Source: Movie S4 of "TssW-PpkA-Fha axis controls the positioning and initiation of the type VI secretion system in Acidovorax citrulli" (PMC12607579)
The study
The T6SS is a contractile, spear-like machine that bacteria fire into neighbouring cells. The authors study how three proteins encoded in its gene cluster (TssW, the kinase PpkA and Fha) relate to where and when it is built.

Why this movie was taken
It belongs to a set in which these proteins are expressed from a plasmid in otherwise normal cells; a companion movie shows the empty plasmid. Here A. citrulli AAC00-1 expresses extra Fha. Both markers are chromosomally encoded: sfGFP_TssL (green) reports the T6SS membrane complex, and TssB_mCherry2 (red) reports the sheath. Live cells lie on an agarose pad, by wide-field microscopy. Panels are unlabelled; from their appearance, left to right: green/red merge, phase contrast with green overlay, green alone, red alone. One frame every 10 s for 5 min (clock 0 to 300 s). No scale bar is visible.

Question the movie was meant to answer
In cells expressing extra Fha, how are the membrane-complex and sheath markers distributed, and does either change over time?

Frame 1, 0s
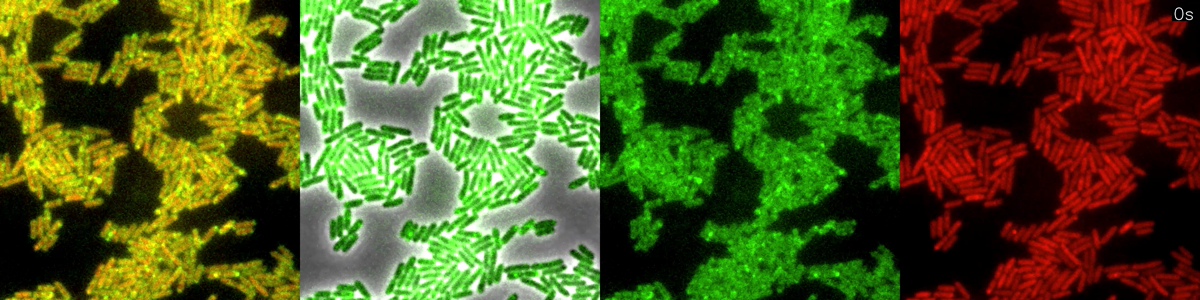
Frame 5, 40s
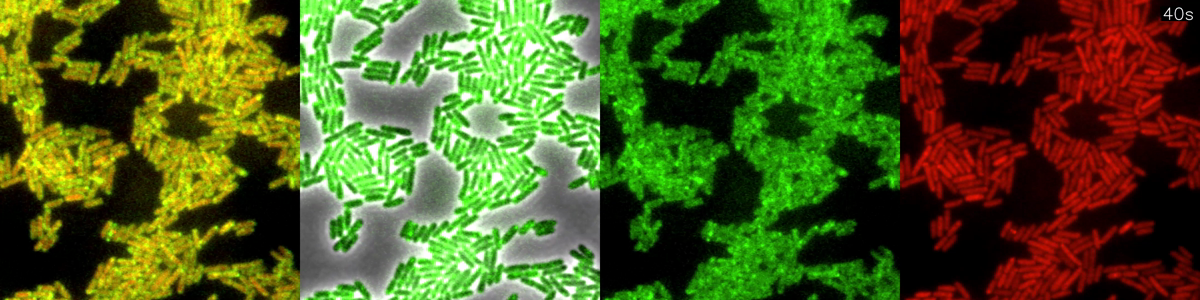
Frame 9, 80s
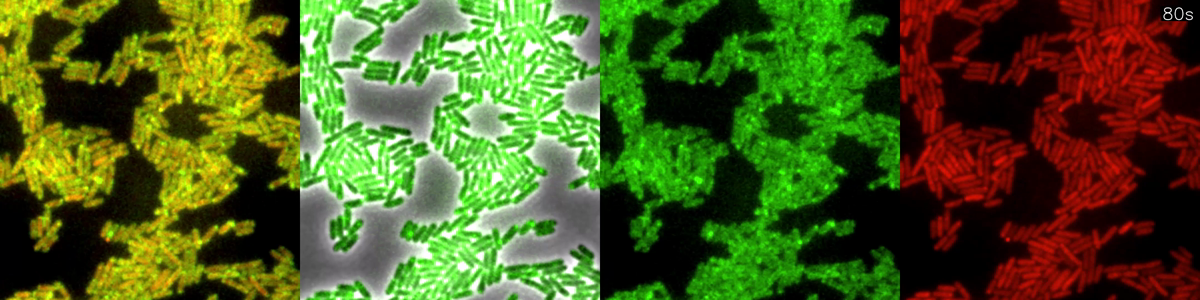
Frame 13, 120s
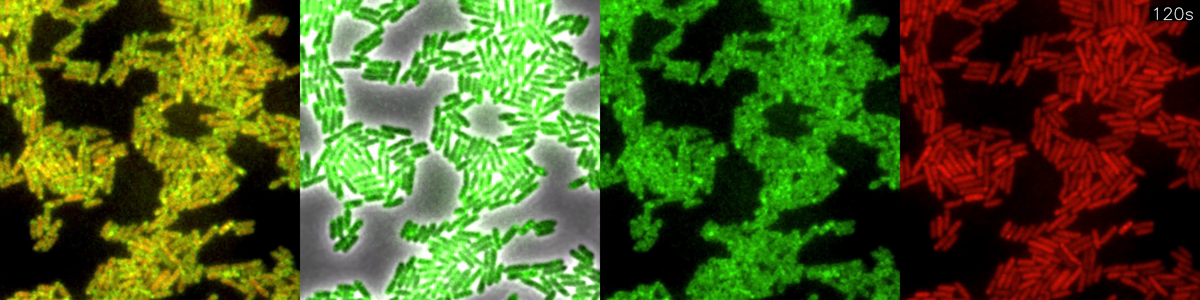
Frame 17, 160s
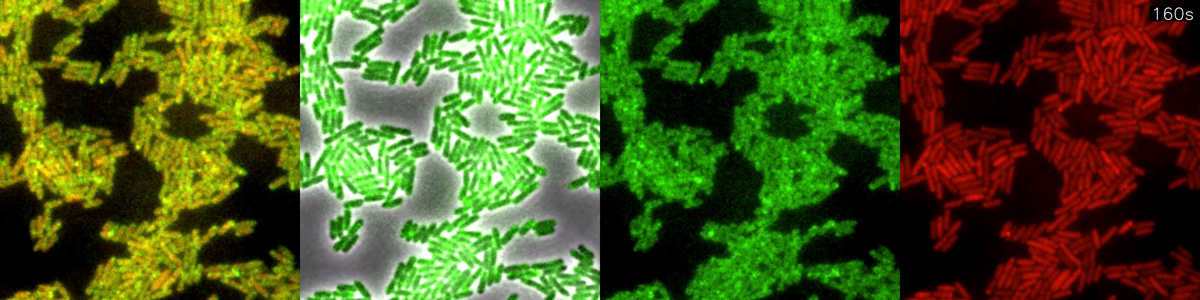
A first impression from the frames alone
Extra Fha, normally a positive factor, goes with loss of both TssL foci and TssB sheaths. Seen: TssB stays a dispersed cytoplasmic pool and TssL a fine grain with sparse foci for all 300 s. By the notes' single contrast criterion this field has about 7 to 19 TssB and 31 to 43 TssL foci per frame, against 174 to 285 and 264 to 318 in the empty-plasmid field. Established: in Agrobacterium, Fha binds TssL phosphorylated by PpkA, and in Serratia, PpkA phosphorylates Fha to overcome TagF inhibition, so Fha is usually described as helping assembly. Inference: too much Fha over its kinase acts as an inhibitor at or before membrane-complex clustering, by titrating PpkA or phospho-TssL. The companion movie with PpkA plus Fha is intermediate, which fits a ratio effect. Limits: one field per strain and display-scaled images.

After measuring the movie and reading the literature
Too much Fha stops the bacterial spear's assembly
In the one field filmed, Acidovorax cells given extra Fha, a protein that normally helps start the type VI secretion spear, almost completely stop building its membrane base and its sheath (7 sheath events in five minutes against 1125 with an empty plasmid), a result that the source paper already reports.

The T6SS is built from a membrane complex (marked by TssL) on which a sheath (TssB) grows. Fha and the kinase PpkA normally help it start. The first reader saw that extra Fha removes both kinds of foci. That is right, and already published.

Seen: in the single Fha field, bright TssL foci fall about 200-fold and bright TssB foci about 400-fold per cell area relative to empty plasmid. Five minutes give 7 linked sheath tracks against 1125, and 2 of 419 cell segments active against 329 of 369. There is no recovery. None of six other fields shows this. The size of the contrast depends on threshold: at a loose cut it is only about 2- to 4-fold, and the fine TssL grain is reproducible in time, so weak clusters may remain. Drift, blur and normalisation do not explain the loss, and one spot in the same field still fires brightly and repeatedly.

The source paper states and plots the result: text, Fig. 6C,D over several fields, and a Fig. 6B field that appears to be this one. PpkA co-expression restores TssL number, mostly at poles, but only about a quarter of the sheaths, at equal Fha protein. The paper's title for Fig. 6 and its Discussion already give the stoichiometry idea. Loss of PpkA activity gives the same diffuse markers (Fig. 4G), which supports a shortage of kinase.

Untested: how excess Fha blocks. The reader's titration of PpkA or phospho-TssL has no direct test in what I read. Against simple loss of phosphorylation, PppA hardly changes killing, and Fha T640A still forms foci. Non-productive binding by Fha is an equal rival. TssL and TssB were not blotted. The nearest other result opened is excess TagF in Serratia, with the same end state from a known repressor.

One lead is beyond the passages and figures I read. In PpkA+Fha 206 of 282 segments are silent where random sharing predicts 52-58%, at all four thresholds; empty plasmid and PpkA alone match random. But plasmid-free ΔtssW and PpkA+TssW also show an excess, so uneven firing is not specific to Fha, and uneven plasmid dose could add to it. I lowered its probability.

Verdict: observation confirmed, mechanism only partly supported, finding in the source paper.

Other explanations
1) Excess Fha binds or condenses partners away from membrane sites whatever its phosphorylation. For: Fha recruits T6SS parts and forms foci without T640 phosphorylation. Against: PpkA rescues at equal Fha level. Untested. About 35%.
2) Less TssL or TssB protein. Against: pools not dimmer than control in display units; PpkA rescue. No blot. About 10%.
3) Focus, exposure or scaling. Against: checks, and bright foci at one spot of the same field. <2%.
4) Burden of a plasmid or of protein expression. Against: 3 of 3 other plasmid fields without fha keep foci; Fha killers survive near 10^8. An inactive Fha in wild type was not found. About 3%.
5) One bad field. Against: several fields in Fig. 6D, all near zero. <2%.
(The mechanism rivals are not all exclusive, so these do not sum to 100.)

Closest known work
Nearest: PMC12607579 (source, opened in part, figures viewed): same strain, markers, result and ratio idea. Nothing in the main finding is left as new.
PMC6082577 (Serratia, opened by keyword passages): excess TagF, a repressor, removes TssB foci and leaves TssL diffuse with TssL level kept. Same end state; differs in the protein in excess.
PMC5995506 (Agrobacterium/Pseudomonas, opened by passages): TagF binds Fha and represses; no inhibition by excess Fha in the passages read.
PMC3953482 (Agrobacterium, opened by passages): Fha binds PpkA-phosphorylated TssL and activates; no inhibition by excess Fha in the passages read.
Seen only in search results, not opened: PMC7545191, PMC8508121, PMC10618060. The source paper cites TssA-TagA and TssA-TssM ratio effects.

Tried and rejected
Focus/blur, pool normalisation, drift and duplicate frames were tested and rejected as causes. First per-cell count without subtracting the static image (0.069 TssB foci per cell per frame in Fha) was contaminated by static cell contrast and replaced. An all-or-none block specific to Fha was considered and weakened by ΔtssW and PpkA+TssW. Tests that cannot be run here: Fha dose per cell (not imaged), phosphorylation, marker protein level, replicate movies. The authors' earlier Fha paper was not found. No paper other than the source was found reporting inhibition by excess Fha (openly licensed papers only).

